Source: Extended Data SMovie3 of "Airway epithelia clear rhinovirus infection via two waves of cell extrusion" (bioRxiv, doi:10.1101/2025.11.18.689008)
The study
The authors infect confluent monolayers of the human bronchial epithelial line 16HBE14o- with rhinovirus and ask how the epithelium responds, including whether cells are extruded (squeezed out apically from the sheet). Virus (RVA16, MOI 3) is added for 1 h at room temperature, then washed off, and the cells are kept at 37 °C.

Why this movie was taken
It is the drug-treated member of a set of three, alongside mock-infected and infected untreated monolayers. Here the cells are infected with RVA16 and treated with JTE-013, an antagonist of the sphingosine-1-phosphate receptor S1P2, which earlier work linked to extrusion. Single panel, phase contrast (20× objective), no fluorescent marker, so infected cells cannot be told from uninfected ones. The authors score a cell as extruding if it floats while tethered to the monolayer and forms no daughter cells. The printed clock runs from 00:00 to 11:55 hr:min, about 5 min per frame; its exact offset from infection is not stated. Scale bar 25 µm.

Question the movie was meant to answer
How often, and when, do cells leave an infected monolayer when S1P2 is blocked?

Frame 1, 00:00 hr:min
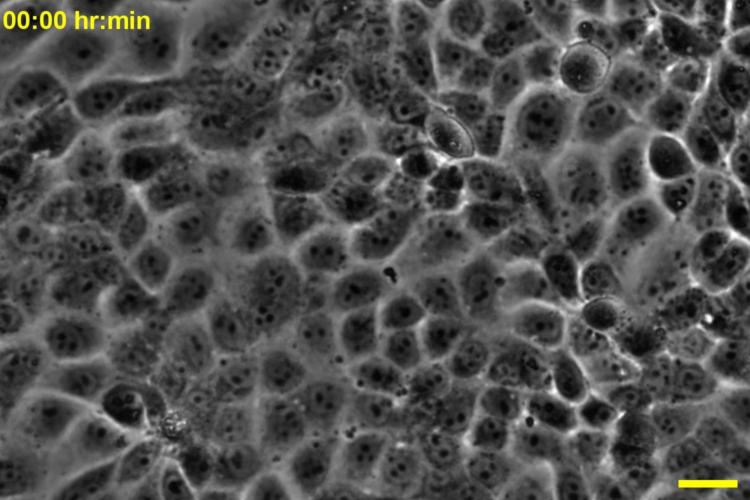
These bronchial epithelial cells form a confluent sheet, sealed by junctions and under tension from each cell's actomyosin cortex. RVA16, a major-group rhinovirus, enters cells through ICAM-1 and copies its RNA in the cytoplasm, so early infection need not alter cell shape. In other epithelia, a cell due to leave releases sphingosine-1-phosphate; S1P2 on its neighbours activates Rho, and a contracting actomyosin ring squeezes the cell out apically while closing the gap beneath it. JTE-013 should weaken that step, so the film tests whether infected sheets still shed cells when the signal is blocked. Receptor-independent exits, such as crowding-driven delamination or simple loss of adhesion, could persist.

At clock zero the sheet is essentially intact: polygonal cells abut, and most show nuclei with dark nucleoli. Packing is uneven, with broad, spread cells in one corner and small, crowded ones elsewhere. A few cells, including two in the upper part of the sheet, are rounded or oval with sharp, refractile edges, so they stand taller than their neighbours. They could be in mitosis or starting to extrude; only daughters or tethered floating will tell. Elongated cells converge on a granular clump, perhaps the remnant of an earlier death or extrusion.

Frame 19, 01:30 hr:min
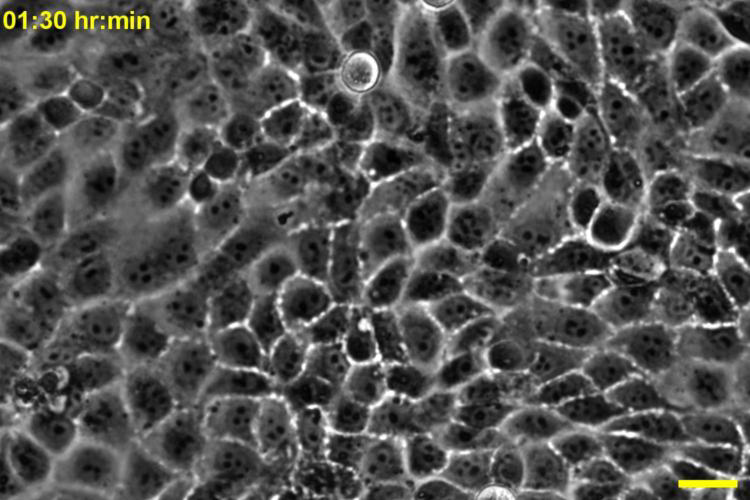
The infected, treated sheet is still proliferating: several rounded cells turn out to be in mitosis. The larger refractile cell in the upper sheet lengthens at 00:15, furrows by 00:20 and is two daughters by 00:30; one settles dark among its neighbours while its sister stays bright and raised for the next hour, so a cell that looks as if it floats can simply be a daughter. The dark rounded cell on the upper right shows separated chromatin plates near 01:00 and is two daughters by 01:15; another pair appears on the upper left by 01:20. Neither infection nor JTE-013 has stopped division.

The oval refractile cell has not divided. It becomes fully round only by about 01:00 and stays bright and raised while travelling with its neighbours. It could be starting to extrude, but half an hour of full rounding is well within a mitosis, so it cannot yet be scored.

From about 00:45, many cell borders become bright and beaded, first on the lower right, then more widely. Junctional ruffling or small intercellular clefts could cause this, as could focus change. The granular clump splits into separate bodies, and the cells converging on it relax, as if a pulling attachment had been released.

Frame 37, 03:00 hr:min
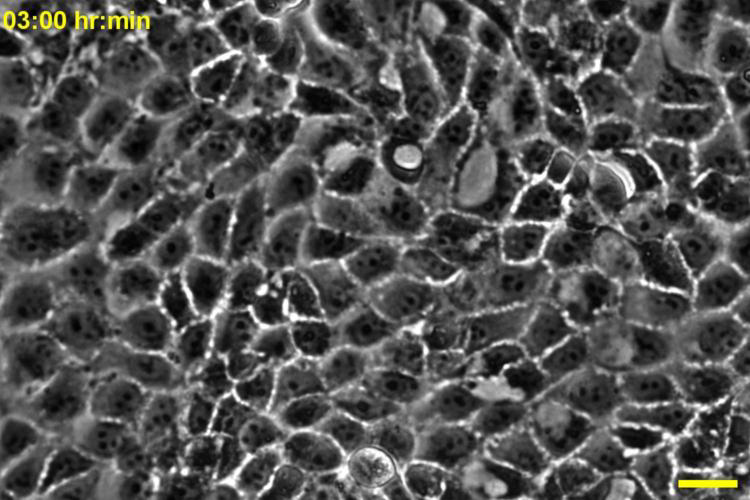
The main new response is the swelling of smooth, pale compartments across the infected, treated sheet. One starts as a faint patch beside a nucleus in a broad cell at 01:40, fades by 02:00, refills from 02:20, and by 03:00 is a taut oval nearly as long as a cell; similar bodies appear in many cells. Their bright, organelle-free look in phase suggests dilute fluid, so they are probably large vacuoles, though fluid trapped between or under cells would look similar. Virus-induced membrane traffic, ion-driven fluid transport or the drug could cause this: in leukaemia cells JTE-013 also inhibits sphingolipid enzymes (PMC8748775). They should not be counted as extrusions.

The long-rounded oval cell proves to be in mitosis. It lengthens at 02:10, furrows by 02:15 and is two touching daughters by 02:35, one bright and raised, the other flatter, before they pass out of the upper edge. By the authors' rule it is not an extrusion, and it had stayed round for over an hour first, so rounding of that length is weak evidence of exit. A granular rounded cell, entering at the lower edge from 01:20, is still undivided.

Beaded borders now reach nearly all cells, which suggests junctional remodelling or clefts, while neighbours stay in contact and the sheet holds together.

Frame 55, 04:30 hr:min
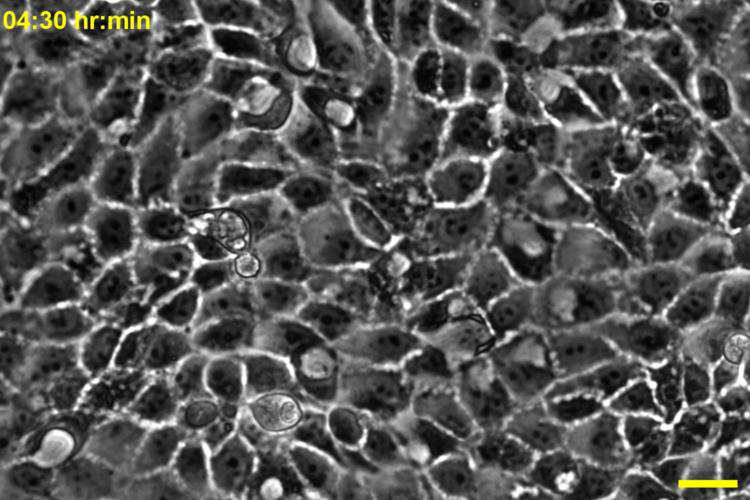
One cell in the infected, treated sheet is now swelling and budding at its surface. Beside a dark rounded neighbour, a granular, bright-spotted cell has a small body emerging at its lower end by 03:20; this turns refractile by 03:30 and stays attached as the sheet shifts. From 04:00 to 04:30 the granular cell itself swells into a thin-walled compartment holding granules. A dying cell losing control of its volume would look like this, but so might a live cell filled by a vacuole. The two bodies probably belong to one event and should not be counted as two extrusions.

On the upper right, a raised cell rimmed by a bright crescent from about 02:55 sinks level with its neighbours by 03:50, so a cell can lift without leaving.

The granular rounded cell near the lower edge has still not divided. It becomes oval and tapered around one inner body but keeps its place among its neighbours, making it a better candidate for tethered extrusion. A second, smaller round body comes in at the right edge from 03:50.

The pale compartments fill and empty. The large oval one lengthens until 03:50, then is gone by 04:00 while its cell keeps a normal nucleus, so abrupt discharge is likely. Others sit within dark rims of cytoplasm, favouring intracellular vacuoles for at least those.

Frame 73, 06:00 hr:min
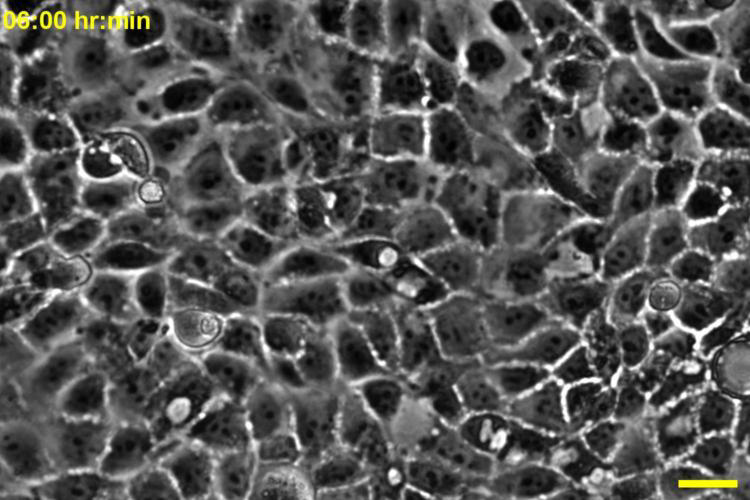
Swollen and rounded cells in the infected, treated sheet stay attached for hours, and no clean, complete release is visible. The thin-walled compartment of the budding cell loses its pale, partitioned look by 05:15 and becomes granular, beside a dark rounded neighbour that was already there. The small body beneath it keeps the same spacing as the sheet moves, so both are probably attached. A second cell, nearby on the left, bulges at one end from about 05:15, its cap smooth and grey over a darker body; local detachment of membrane from the actin cortex or the start of rounding could cause this.

The granular extrusion candidate now looks like a swollen, translucent sac with one inner body, still undivided and in place; it could be a dying, tethered cell rather than an intact extruding one. The small round body from the right edge is now fully in view, about 14 µm across, also undivided and wedged at a junction between neighbours.

Vacuoles keep cycling: one in the upper sheet is lost between 05:00 and 05:15, and a central pair swells, then shrinks by 06:00 with dark cytoplasm persisting around both. Vacuole emptying therefore need not destroy the cell. Neighbours still abut, so the sheet remains closed.

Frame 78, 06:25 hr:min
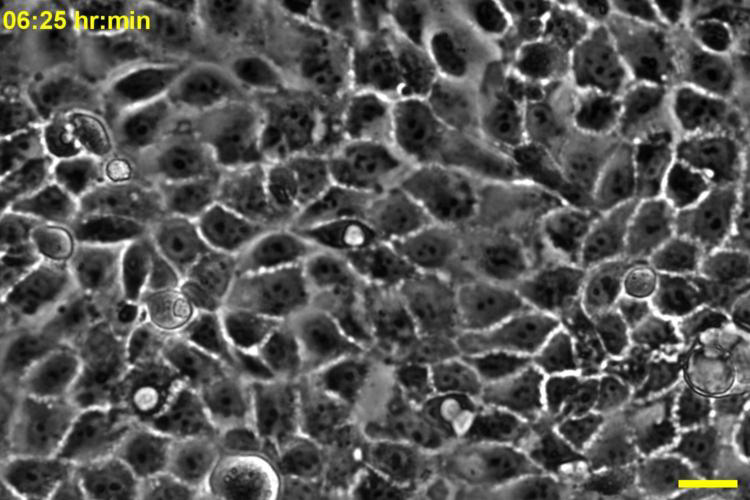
Several cells in the infected, treated sheet are rounding at its surface without any visible release. On the left, the bulging cell's cap changes from a shallow dome into a smooth, almost complete sphere by 06:15, either a large bleb filling with fluid or the cell body itself rounding. At the lower edge, a broad granular body, only partly in view since 05:40, gains a bright halo from about 06:10, so it probably stands higher: a new extrusion candidate, though mitosis or swelling could look similar. A large smooth sphere at the right edge gains pale lobes around 06:20; its dark rim resembles the cytoplasm around the vacuoles elsewhere, so a swollen vacuole is as likely as blebbing.

The budding cell, its small companion, the translucent sac and the small round body all hold their places among neighbours. The left of the field moves faster than the right, so the cells are migrating as a sheet and not merely carried by stage drift; travelling with the sheet is expected of any attached cell but is only weak proof of a tether.

The lower vacuole of the central pair fades by 06:15 while the upper persists, so neighbouring compartments empty independently. Neighbours still abut without visible gaps.

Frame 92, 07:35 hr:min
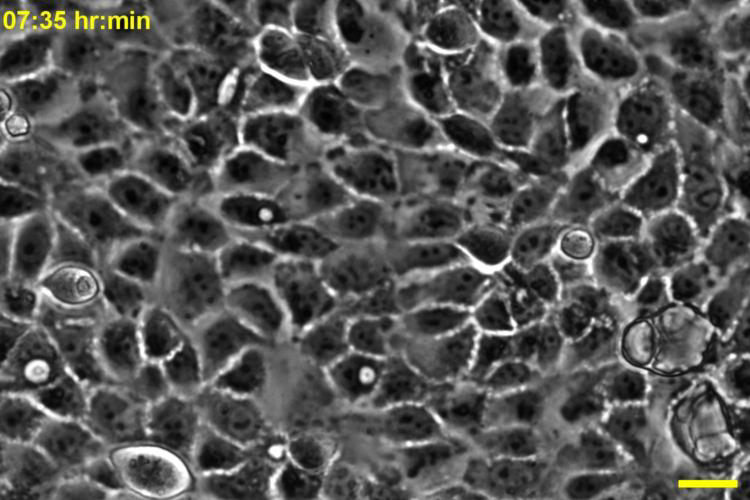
The infected, S1P2-blocked sheet keeps its raised cells anchored rather than clearly releasing them. The translucent sac is pulled into a teardrop by about 07:00, its tip fixed beside a small dark cell or remnant. This shape suggests a tether under tension, better evidence of attachment than shared movement. Its inner body persists and it does not divide. The granular cell at the lower edge comes more fully into view as a bright-haloed oval, undivided for over an hour, so extrusion or swelling now looks likelier than normal mitosis. By contrast, the rounded body on the left loses its refractile rim by 06:45 and lies dark among its neighbours, so it has probably settled. The budding cell's sac narrows to an oval joined to its small companion by 07:00, as if a fragment were being pinched off.

The right-hand body becomes a multi-lobed cluster of thin-walled compartments, and a similar one enters below it from about 06:55. In the upper sheet, two neighbouring cells, each with its own nucleus by 06:50, lift together into a raised profile by 07:25. They are not the products of a division at this time; crowding could lift them.

Two central vacuoles enlarge until about 06:50, then shrink to small bright spots by 07:25, while their cells survive. Neighbours remain closely packed.

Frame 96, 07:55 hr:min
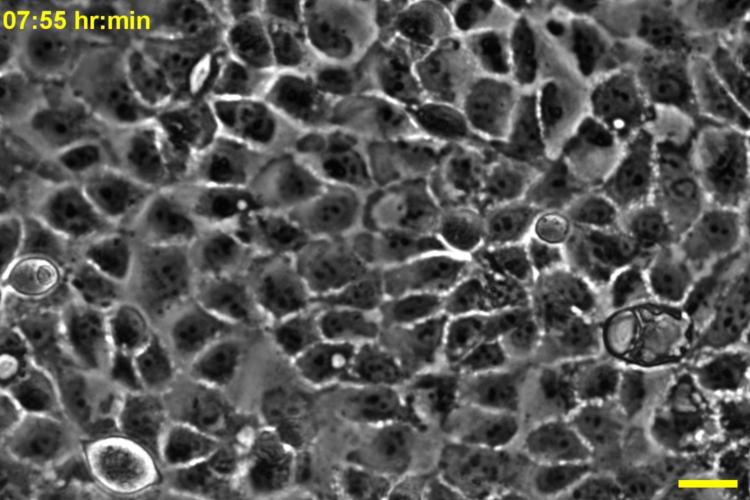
Swollen compartments in the infected, S1P2-blocked sheet are emptying while cells remain beneath them. The lower right-hand body loses its taut, partitioned outline between 07:35 and 07:40, but dark, granular cytoplasm with smaller pale vesicles stays in its place at 07:55. That speed fits sudden discharge of a large vacuole or rupture of a bleb, and it has not removed the cell. The upper right-hand body only crumples. None of this shows a cell cleanly released.

Near the bottom, a raised cell beside a bright body becomes pointed at 07:50, and at 07:55 two dark bodies lie in its place, probably a division: one rounded, the other flatter and mottled.

The haloed lower cell stays undivided and tapers at both ends, suggesting anchorage on two sides; the translucent sac's tail shortens, so its tether may have slackened or retracted. The two raised upper cells flatten back into the sheet side by side by 07:50, so lifting here was reversible. A dark central cell, edged by a bright crescent, rounds up, its fate unresolved.

In the upper right, one cell's vacuole shrinks by 07:45 and refills by 07:55, displacing the nucleus, so cycling can take minutes without obvious cell loss.

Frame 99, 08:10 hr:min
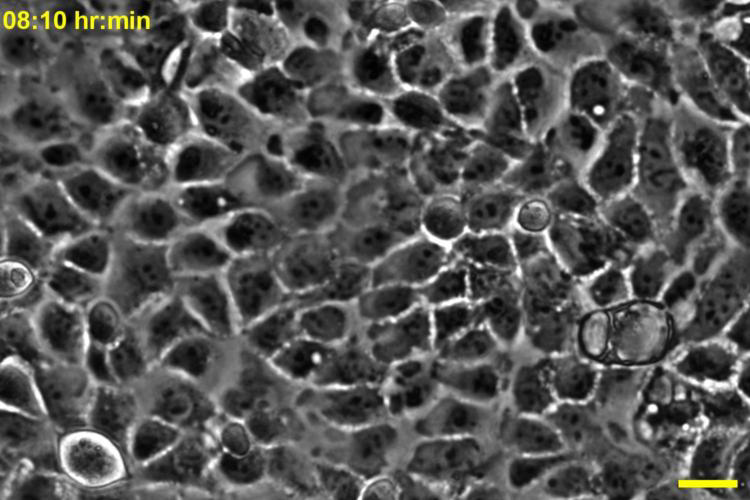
Swollen bodies in the infected, S1P2-blocked sheet can refill after crumpling. The large right-hand body regains a smooth, taut outline, its bigger compartment rounding out between 07:55 and 08:10 while the partition to the smaller one persists. Its membrane must therefore still hold fluid, as an intact vacuole or a resealed bleb would; a disintegrating cell would not be expected to recover like this. Below it, the cell whose large compartment emptied stays in place as dark cytoplasm, now with several small pale vesicles. Near the bottom, the rounded member of the probable daughter pair becomes a dark-rimmed oval by 08:05, beside its flatter, mottled partner.

The dark central cell becomes a haloed sphere by 08:00 and stays round without dividing through 08:10, so mitosis and early extrusion both remain possible. The haloed lower cell is still undivided and in place, and the small round body keeps the same neighbours.

The large central vacuole fades by 08:10 and the upper-right one largely empties, leaving both sites occupied by cells. No clean release is visible, and neighbours remain in contact.

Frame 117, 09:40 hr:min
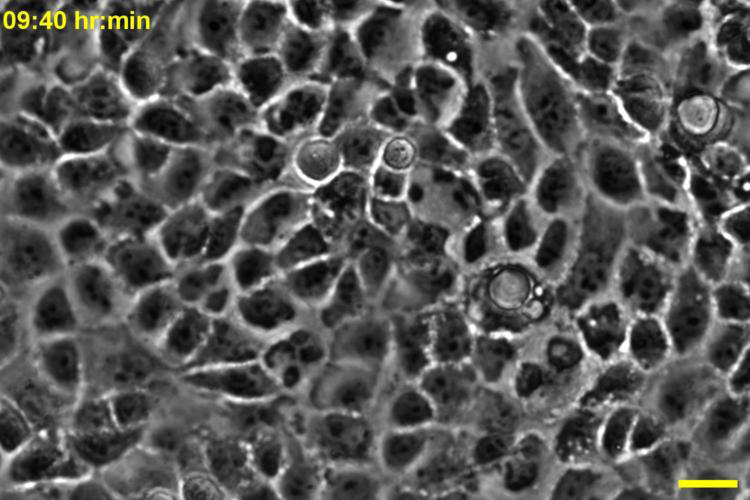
The S1P2-blocked, infected sheet is still holding rounded cells at its surface, with no clean release visible. The central haloed sphere has stayed round and undivided for about 100 minutes. Faint plate-like dark bars cross it at 08:55 to 09:00 and then fade as its interior turns paler and more even, so a stalled mitosis is at least as likely as arrested extrusion or slow death. The small round body nearby has kept its size and its place between the same neighbours for nearly six hours, too long for mitosis and as a tethered body would. The haloed lower cell leaves the field by 09:25 still undivided, so its fate is unknown. New rounded cells come partly into view at the lower edge from 09:10, and a raised pair sits on the upper right from 08:45.

The large right-hand body remodels: its two taut compartments give way by 08:50 to one sphere inside a dark, vesicle-studded rim, like a vacuolated cell. Below it, the cell whose big compartment emptied flattens and spreads, with nucleus-like dark contents and a small pale inclusion by 09:15. It has apparently survived.

Below the small round body, a new pale vacuole swells by 09:10 and pushes dark cell contents aside, then changes shape without obvious cell loss. Neighbours remain closely packed.

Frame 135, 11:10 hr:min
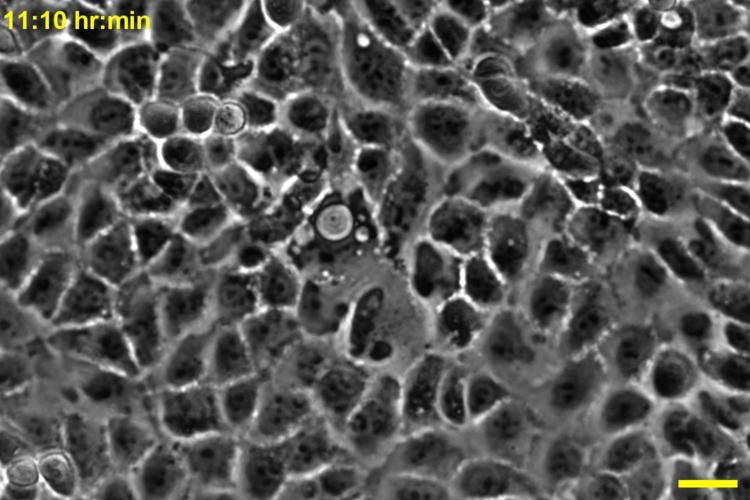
The infected, S1P2-blocked sheet keeps its rounded cells for hours rather than visibly shedding them. The central sphere still has not divided after about three hours, making normal mitosis very unlikely; its outline turns angular from about 10:25 and its halo thins by 10:55, so it may be sinking back among its neighbours. The small round body stays beside it, while the cell between them compacts and rounds up, perhaps from crowding. Two more rounded, undivided bodies, side by side near the lower left, keep their places and are further candidates. The vacuolated body draws closer to the central group, so cells are rearranging within the moving sheet.

Vacuolated cells mostly outlast their vacuoles. The right-hand body keeps one sphere and smaller vesicles as its dark cytoplasm becomes angular among its neighbours. At the upper right, another large vacuole breaks up at 09:50, rounds again by 10:00 and shrinks away by about 10:35, leaving a dark, nucleated cell. The vacuole near the small round body empties by about 11:00, also leaving a nucleated cell. Below the right-hand body, the cell that earlier lost its swollen compartment is now broad and pale around dark, nucleus-like contents, so that loss did not kill it.

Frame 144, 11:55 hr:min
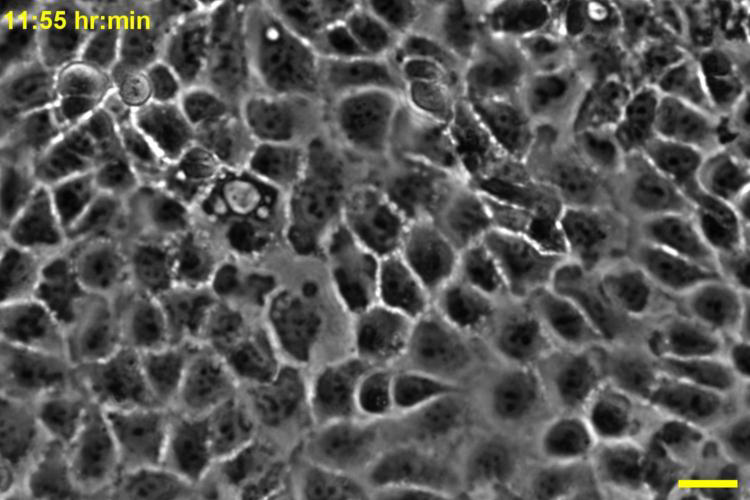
The infected, S1P2-blocked sheet ends the film still holding rounded cells, with no clean release visible. The long-lived sphere loses its halo and flattens from about 11:20, and by 11:50 a large pale dome has swollen at its site over a dark, flattened cell. This is probably a bleb or vacuole, from either that cell or its compacted neighbour, rather than mitosis. The small round body, now in view for eight hours, keeps its place beside the same dark cell, consistent with tethering. The two rounded bodies near the lower left pass out of the field by 11:40, undivided.

The broad pale cell ends with a mottled nucleus, once more an ordinary spread member of the sheet. Above it, the sphere in the dark-rimmed body becomes angular among small vesicles: a vacuolated or cell-in-cell state fits best, though slow death is possible. A nearby vacuole appears by 11:20 and fades by 11:55 without obvious cell loss.

Neighbours remain packed. At matching times, what appears to be the untreated infected film carries roughly twice as many rounded, refractile bodies and clusters per field. That fits fewer cells leaving under blockade, but single fields without a drug-only control cannot tie the difference to S1P2.

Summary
This bronchial sheet stays sealed by balancing division, junctional tension and cell loss. In other epithelia, sphingosine-1-phosphate from a departing cell acts through S1P2 on its neighbours, whose contracting actomyosin ring squeezes it out (PMC4337653); JTE-013 should weaken that step. The infected, treated sheet starts confluent and keeps dividing: refractile rounded cells split at 00:15 to 00:30 and 02:10 to 02:35, and others around 01:15. Cell borders become bright and beaded from about 00:45. Pale vacuole-like compartments swell from 01:40, then empty and refill for hours, usually leaving a nucleated cell; even a large swollen body that deflates at 07:40 persists as a spread cell to 11:55. Other cells round up and stay undivided for hours, while some raised cells settle back (by 03:50, 06:45 and 07:50). Neighbours remain packed at 11:55. Infection, the drug or both could drive these changes, since individual infected cells cannot be identified.

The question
The movie answers this partly. I saw no clean, complete release. Six undivided rounded cells or bodies are plausible tethered extrusions: the translucent sac (01:20 to 08:10), the small round body (03:50 to 11:55), the haloed cell (05:40 to 09:20), the central sphere (08:00 to about 11:20) and two bodies at the lower left (from 09:10 and 09:40, until about 11:35). The refractile oval cell of the first two hours divides, so it does not count. The sac's teardrop shape at 07:00 to 07:45 is the best evidence of a tether. Candidates arise throughout, without an obvious burst. The sheet slides about 380 µm in 12 h, more than a field width, so most cells enter or leave view and this is neither a firm count nor a rate. From 04:30 to 11:10, about four to seven rounded or swollen bodies are present per field, against about ten to twelve in what appears to be the untreated infected film and one to four in the mock. These counts by eye from single fields fit fewer extrusions under blockade. They agree with measles-infected airway cultures, where JTE-013 reduced shedding of infected cell clusters (PMC11998495), but JTE-013 also inhibits sphingolipid enzymes (PMC8748775).

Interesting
1. Vacuole-like compartments repeatedly fill and empty while many host cells survive (01:40 to 11:55). They are rare in the mock and untreated infected films, so the drug, alone or with virus, is a likely cause. They could reflect disturbed endosomal traffic or fluid transport. I am confident of the cycling, less so of its cause. Fluid-phase dextran, a membrane dye and a drug-only control would test this.

2. The central sphere rises, stays undivided for over three hours and seems to sink back (08:00 to 11:20). Faint plate-like bars at 08:55 to 09:00 hint at mitotic arrest; a stalled or reversed extrusion is the alternative, and my confidence is low. Labelled chromatin, live actin and myosin, and three-dimensional imaging would separate these, with S1P2 knockout testing drug specificity.

3. Bodies that look like blebbed, dying cells can recover. One refills after crumpling (07:55 to 08:10), and another deflates at 07:40 and ends as a spread, nucleated cell. I am fairly sure of this sequence, not its mechanism. Scoring by shape alone could therefore overcount death; propidium iodide and a caspase reporter would show which bodies are really dying.

